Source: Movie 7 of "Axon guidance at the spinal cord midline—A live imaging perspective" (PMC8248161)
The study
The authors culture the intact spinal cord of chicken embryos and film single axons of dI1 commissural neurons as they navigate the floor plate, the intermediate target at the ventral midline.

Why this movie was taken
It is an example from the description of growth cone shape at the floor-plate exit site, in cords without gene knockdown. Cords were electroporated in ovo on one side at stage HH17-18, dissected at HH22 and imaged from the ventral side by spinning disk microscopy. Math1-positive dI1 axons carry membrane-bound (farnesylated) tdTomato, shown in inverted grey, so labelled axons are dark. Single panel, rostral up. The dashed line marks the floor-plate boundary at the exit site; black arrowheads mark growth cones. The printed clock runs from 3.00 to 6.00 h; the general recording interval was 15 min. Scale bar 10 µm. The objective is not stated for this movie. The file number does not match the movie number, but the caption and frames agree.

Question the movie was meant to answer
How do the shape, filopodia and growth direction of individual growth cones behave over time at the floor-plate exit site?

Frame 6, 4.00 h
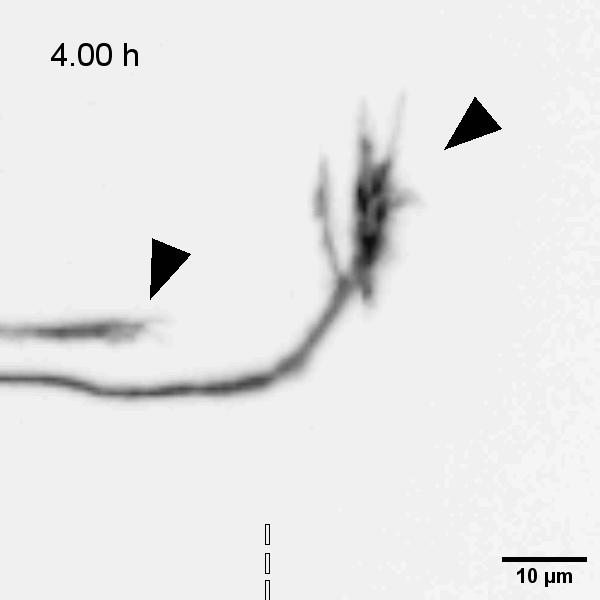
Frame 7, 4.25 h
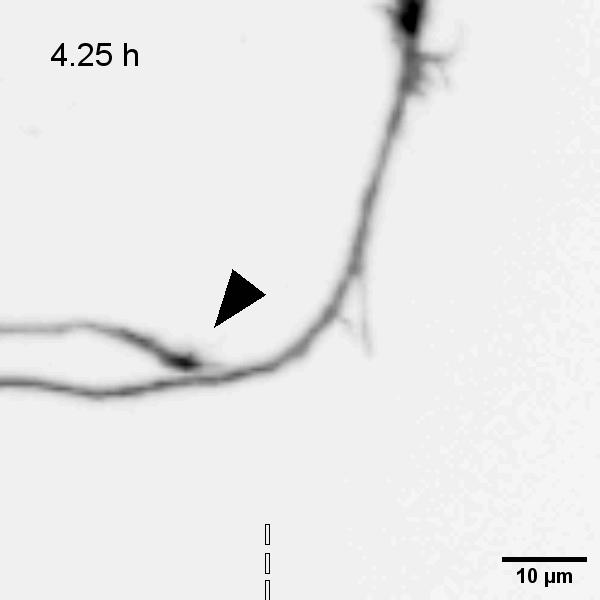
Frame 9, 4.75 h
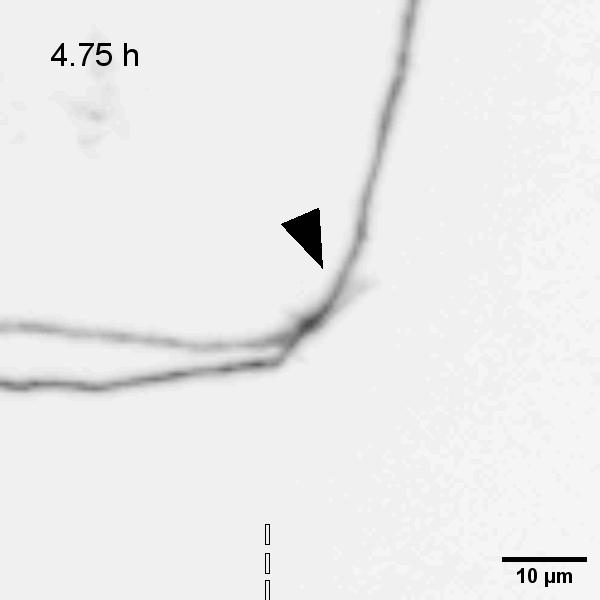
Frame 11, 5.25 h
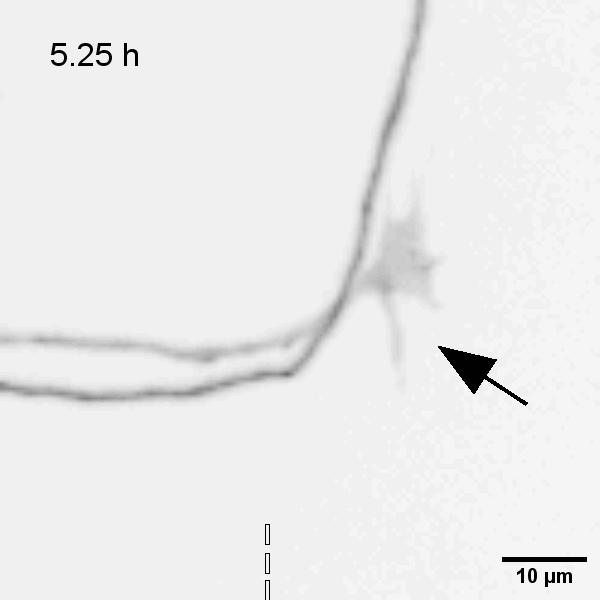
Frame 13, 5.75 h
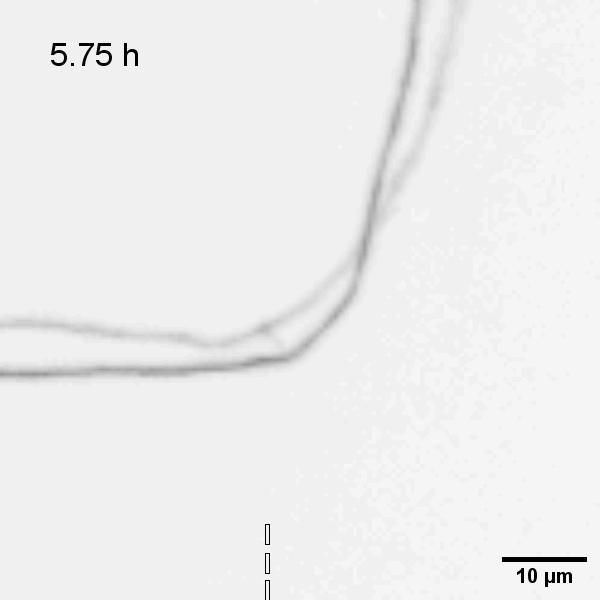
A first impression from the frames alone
The second growth cone crosses the pioneer's shaft and broadens again on the far side, instead of following it. Seen: at 4.50 h its leading process curves rostrally on the floor-plate side of the pioneer's bend, as if to follow it. By 4.75 h the body overlaps the pioneer in projection and a process emerges on the far side. By 5.25 h it is a broad, multi-directional form about 16 µm beyond the border, and it then turns rostrally in a separate, more lateral path. Inference: prior contact with a correctly turned axon does not replace the cell's own sampling of rostrocaudal cues, and homotypic fasciculation is weak here. The pioneer's shaft could even act as a barrier or repel it into a neighbouring lane. Depth is unresolved, so the crossing may occur without contact.

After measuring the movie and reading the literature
Later growth cone crosses earlier axon, then turns
At the edge of the floor plate, a later nerve fibre passes across an earlier fibre that has already turned, spreads its tip on the far side and then turns towards the head only 3-4 micrometres away; the same sequence was seen in 3 of 8 meetings between fibres that could be scored by eye, and whether the fibres touch is unknown.

What cannot be said comes first. The movie is a projection, so it does not show whether the second growth cone touches the first axon, and nothing here tests why it crosses. Ablation and z-data for this pair are missing.

What is seen is clear. The first axon turns rostrally and leaves an ascending shaft across the route of the second. At 4.50 h the second tip bends rostrally on the floor-plate side; at 4.75 h it overlaps the shaft; at 5.00 h the growth cone lies beyond it, 13 µm past the border; at 5.25 h it is a broad form 15 µm past the border with filopodia pointing both ways; by 5.50 h it heads rostrally.

Three measurements soften the reader's wording. The new lane is only 3-4 µm lateral of the old one, and the axons overlap in projection over part of the bend, so this is neither tight bundling nor avoidance. The growth cone was slim before crossing, so it does not broaden 'again'. And the broadening is the ordinary exit enlargement: the pioneer does the same without a labelled shaft in view, and the paper reports rostral and caudal filopodia in all 305 axons.

Other movies show that crossing occurs but is not the rule. Among eight meetings I could score by eye, three show crossing, spreading beyond and then turning: Movie 7, Movie 14 and Movie 9. Two cross only after they have turned, with no renewed spreading, and three turn medial to the shaft. One further axon, left out as ambiguous, seems to run along another. In Movies 9 and 14 the growth cone is already broad before it crosses, so sampling is not reserved for the far side.

One pair can be examined in depth. In Movie 14 the shafts are 2.8-3.0 µm apart dorsoventrally at the crossing, in two opposite views of one stack taken after the event. Shafts can therefore pass without adhering, but filopodia could still touch, and Movie 7 may differ.

My reading is that a growth cone runs its exit programme where it stands and may pass a neighbour in its way. A barrier is unlikely in Movie 7, since the shaft is passed within 15-30 minutes, but the three medial turns leave it open elsewhere. The paper's suggestion that earlier axons speed later ones is not contradicted; this single follower was slower, which one pair cannot decide. Independent navigation of dI1 axons from the two sides is known, while zebrafish nucMLF axons stay on a neighbour they touch. Of the figures opened, none describes or counts this crossing. What is left as new is a small descriptive point, expected from geometry.

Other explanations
1. Crossing at different depths with no contact at all: for, about 3 µm between shafts in the one pair with depth views; against or open, filopodial contact cannot be excluded, and depth is unknown for Movie 7. About 50%, and compatible with the best explanation.
2. Assistance from the pioneer (loose tracking along the bend, then leaving): for, rostral bend at 4.50 h, projected overlap, faster turning by later axons (Figure 7j, R² = 10%, p < 0.0001), and axons turning medial to and alongside a shaft in Movie 9 frames 20-26. Against, the follower here took about 1 h from border to clear rostral heading versus about 0.5 h for the pioneer (1 pair, 15 min sampling). About 30% as a contribution.
3. Barrier or repulsion into a neighbouring lane: for, 3 of 8 scored growth cones turn medial to the shaft rather than cross it. Against in Movie 7, the shaft is passed in 15-30 min without visible collapse and the final offset is only 3-4 µm. About 10% for Movie 7; not excluded for the others.
4. Drift or display artefact: against, continuity over frames and crossings in two further high-magnification sequences. About 2%.

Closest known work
Nearest: PMC8248161 (source, opened): same cells and same exit programme, with a suggestion of help from earlier axons. Left as new: only the description that some later growth cones cross an earlier same-side axon's ascending shaft and are broad again beyond it (3 of 8 scored events). 
PMC3639936 (Phan & Butler 2013, opened as passages): chick dI1 populations of the two sides project independently; same idea, but bilateral populations and not live same-side pairs. 
PMC2278142 (zebrafish nucMLF, opened as passages): growth cones that contact a neighbour stay on it and extend along it (32 growth cones); opposite outcome, different tract. 
PMC5855093 (CYFIP2, retinal axons; opened, my keywords matched nothing, only the abstract used): contact-triggered fasciculation and repulsion; different system. 
Yaginuma 1991 and Stoeckli & Landmesser 1995 are cited in the source and were not read.

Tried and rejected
'Followers routinely cross', from my first draft, is withdrawn: only 3 of 8. Event list: full sequence - Movie 7; Movie 14 GC2; Movie 9 frames 7-12. Crossing only after turning, no renewed spreading - Movie 2 dark axon frames 21-26; Movie 2 middle axon frames 26-33 (turns medial first). Turned medial without crossing first - Movie 9 upper growth cone frames 13-19; Movie 9 lower growth cone frames 20-26; Movie 2 upper axon frames 21-25. Scored by eye by one observer, not blind, not all pairs. Left out as ambiguous: Movie 9 dark growth cone frames 21-27, because another axon ascends through it; Movie 2 pale axon frames 19-29 running along the dark axon, which would be a case of following; Movie 26. Counting that follower would give 3 of 9. 
Automatic segmentation by opening merged shaft and growth cone and was discarded. Frame 11's high background SD is the drawn arrow. Searches surfaced no report of this crossing, by titles and abstract openings only.

